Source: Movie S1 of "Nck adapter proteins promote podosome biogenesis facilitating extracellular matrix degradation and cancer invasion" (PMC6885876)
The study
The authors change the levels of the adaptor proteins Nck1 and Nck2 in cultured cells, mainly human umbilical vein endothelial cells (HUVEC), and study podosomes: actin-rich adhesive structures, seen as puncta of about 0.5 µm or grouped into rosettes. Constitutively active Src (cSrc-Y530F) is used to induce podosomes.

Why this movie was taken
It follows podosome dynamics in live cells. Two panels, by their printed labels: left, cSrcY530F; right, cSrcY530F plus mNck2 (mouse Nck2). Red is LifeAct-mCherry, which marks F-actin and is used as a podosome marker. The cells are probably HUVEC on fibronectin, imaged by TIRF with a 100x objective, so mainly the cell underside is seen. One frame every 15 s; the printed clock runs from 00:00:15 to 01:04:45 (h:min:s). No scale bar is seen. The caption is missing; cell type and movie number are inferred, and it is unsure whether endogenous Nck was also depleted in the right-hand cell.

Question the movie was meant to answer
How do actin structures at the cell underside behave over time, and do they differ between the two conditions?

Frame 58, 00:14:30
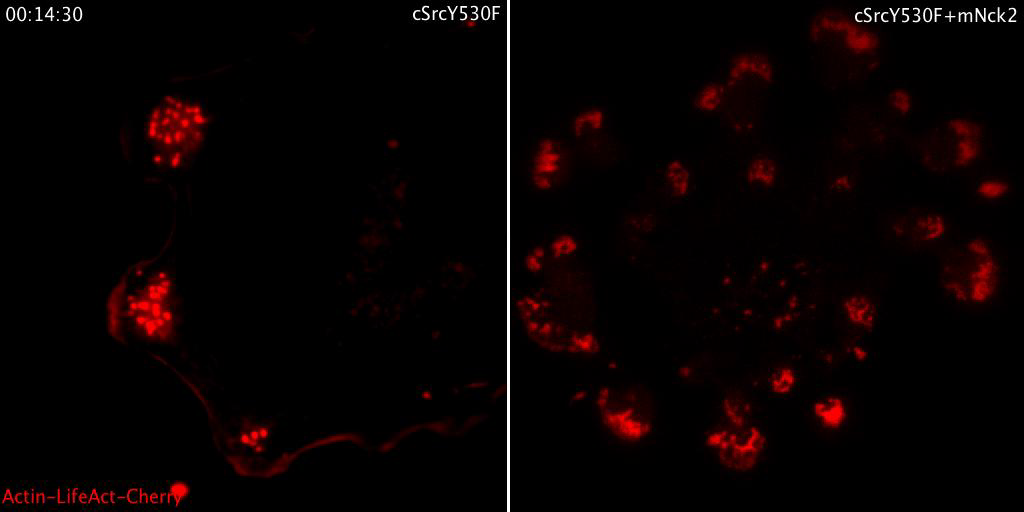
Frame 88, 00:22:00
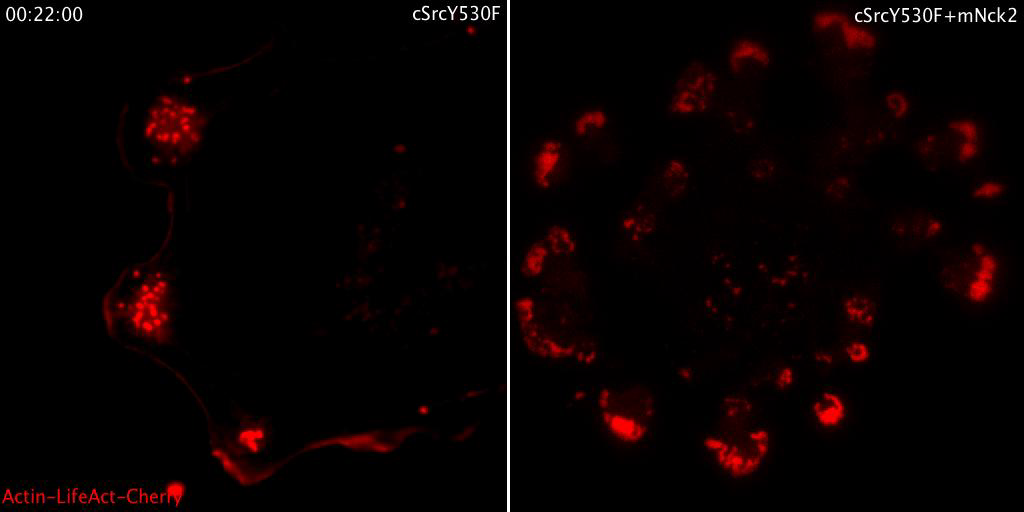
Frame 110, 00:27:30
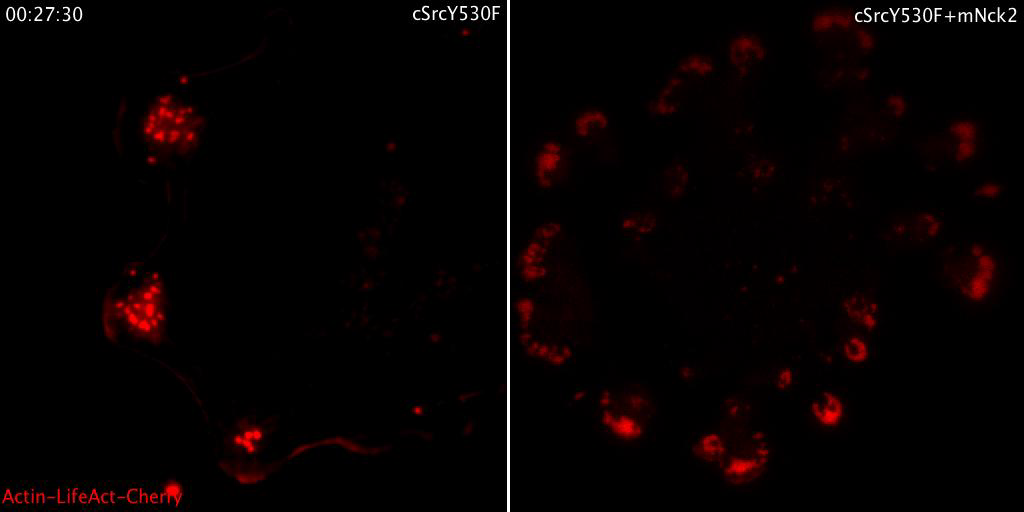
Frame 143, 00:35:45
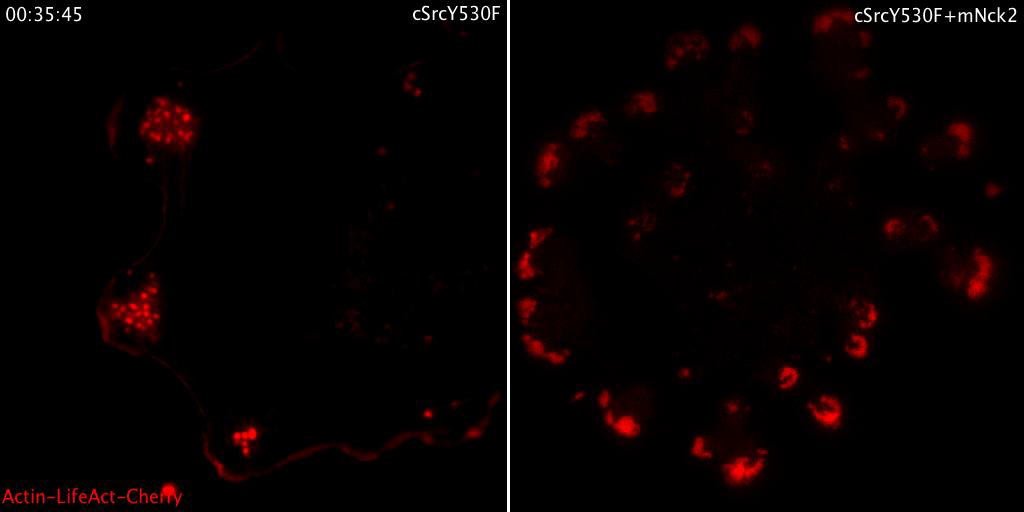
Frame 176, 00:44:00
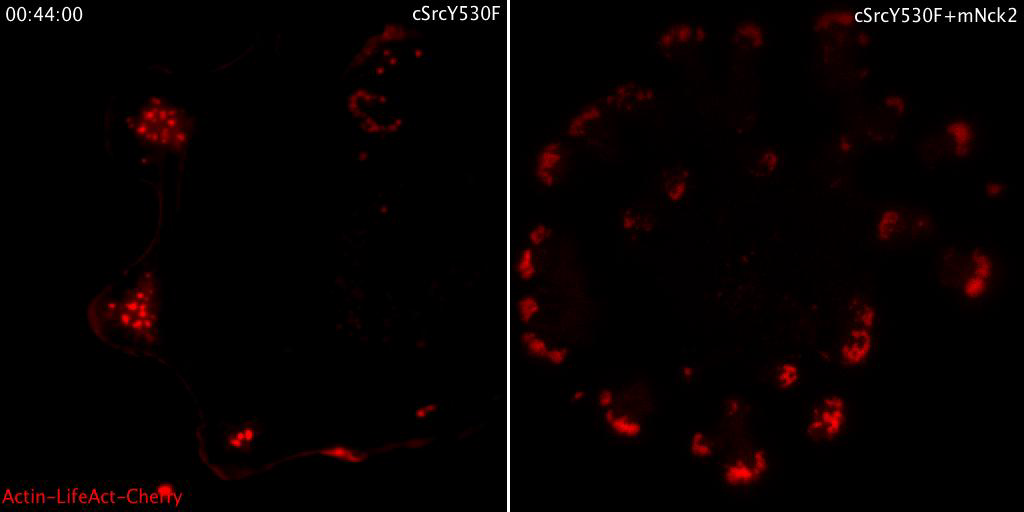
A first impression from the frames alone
Fixed remnant puncta stay at the original rosette sites for about 50 min after the assembly leaves or collapses. Seen: as the lowest assembly becomes an outward crescent, strands behind it condense into one small spot. That spot stays at about the position of the assembly's centre at 0:15 until the end. The neighbouring inner rosette fades to near nothing by about 9:00-13:00, but a single punctum at its site is visible again from about 14:30 and persists to 1:04:45, so it did not simply dissolve as note 2 suggested. Established: individual podosome cores usually last minutes. Inference: a renewing core, or a different adhesive structure, may mark the founding site, for example as a scaffold or integrin anchor or at a degraded matrix patch. The movie cannot tell one long-lived spot from repeated renucleation at one place.

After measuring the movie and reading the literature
Two actin spots outlast their shrinking adhesion clusters
In one cell, two small actin spots lasted about 50 minutes where larger adhesion clusters had moved away or shrunk, but one slid inward, 8 of 12 strongly dimmed clusters left no continuous spot, and one equally lasting spot had no cluster at all.

What would settle this could not be run: there is no adhesion or podosome marker beside actin, no imaged matrix and no bleaching. Whether these spots are podosomes, and why they last, is untested.

The two spots themselves are real. In the Nck2 cell, the lowest assembly opens into a crescent that moves outward. Behind it a strand breaks into three or four dots, and one main dot remains to the end. A small inner assembly shrinks within about ten minutes to one dot that also remains. Both were found in every frame from 60 to 259. They share the cell's flicker and never repeat pixel for pixel.

Three parts of the first reading fail. The inner dot never vanished: it dimmed and partly recovered. The dot behind the crescent is not fixed: it slides about 12 pixels inward, away from the old centre. And remnants are not the rule. Of 22 assemblies, 12 dimmed strongly; 4 of those 12 held a continuous spot, against 18 of 233 patches that never had an assembly. The excess is suggestive only, because the cut-off was chosen after the fact and the patches overlap. Two of the four are dim groups or smears rather than single dots, leaving 2 clear remnants of 12. A nearby streak with no rosette is steadier than either.

The simplest account is ordinary: one assembly left a residue as most of it moved outward, and the other shrank where it stood. A cluster in the cSrc-only cell also thins to about two cores, though it drifts, so nothing here is specific to Nck2. In Src-transformed fibroblasts, dividing rosettes leave while non-dividing ones stay near their origin (PMC5765046). Actin cores can renew while the surrounding structure is still (PMC4382279), and stable integrin arrays can host returning cores (PMC4179490). A small adhesion at the end of a strand remains possible: the Dok1 movie has lasting spots on strands. A mark fixed in the matrix is unlikely for the sliding dot and untested for the other.

The source paper reports de novo formation, fission and fusion, and Figure S2 shows a rosette splitting into several clusters. I found no single remnant or core lifetime in the passages read, nor in Figures 1-3, 6, 7 or S1-S4. What is left as new is small: two timed remnants in one endothelial cell. Imaging vinculin, Tks5 and fluorescent fibronectin, with bleaching of the dots, would decide.

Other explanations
1) Small adhesion or actin patch at the end of a strand, not a podosome (about 25%). FOR: F is steadier than either spot; s007 has lasting spots on strands; Figs 2A and 6E show isolated dots or dots on strands. AGAINST: A and B are rounder than F and arise within podosome groups. 2) A special founding scaffold or degraded-matrix mark (about 7%). FOR: 4 of 12 against 18 of 233 patches; persistent integrin arrays host returning cores in dendritic cells (PMC4179490). AGAINST: 8 of 12 lack it; of the 4, two are not single dots; A moves about 12 px, too far for a fixed matrix mark unless the core changed. 3) Debris or video artefact (about 3%). AGAINST: shared flicker, no identical patches, origin in live assemblies. One lasting core versus repeated re-formation: undecided; no extinction was seen at 15 s, but internal renewal would be invisible.

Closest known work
Nearest: PMC5765046 (opened). Src-fibroblast rosettes become concave, split and leave; non-fission rosettes stay near their origin; de novo rosettes last a median 204 min. Same: leaving versus staying. Differs: fibroblasts, and no single remnant spot in the passages read. PMC4179490 (opened): dendritic-cell cores last 196 s while β2 integrin persists, and about 17% of sites host returning cores. Same: site reuse. Differs: cores intermittent, integrin imaged. PMC4382279 (opened): states that Src-fibroblast cores renew repeatedly while the ring is still. Differs: intact ring. PMC6382826 (abstract only): endothelial rosette signalling. Left as new: two timed single remnants in one endothelial cell. Searches cover titles and abstracts only.

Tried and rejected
Occupancy within 9 px of frame-1 centroids: uninformative, since random positions reach a median of 0.39 and A itself falls to 0.35 late because it moves out of the circle; replaced by the footprint test. That test has limits: moving crescents can supply spots, fixed footprints ignore drift, and 18 of 233 controls also pass. Stationary spots in the left panel: 0 of 85, but the test also rejects A, so it says nothing about Nck2. In a check, left clusters 40 and 55 keep tracked cores while dimming to 0.08-0.09 late, so no Nck2 effect is claimed; bleaching confounds that panel. Frozen-block artefact: rejected. A carried by a retreating haze edge: not supported, edge at y 392-394 from frame 110 while A moves in. Core-shape comparison: only 3 separable left cores, not used.

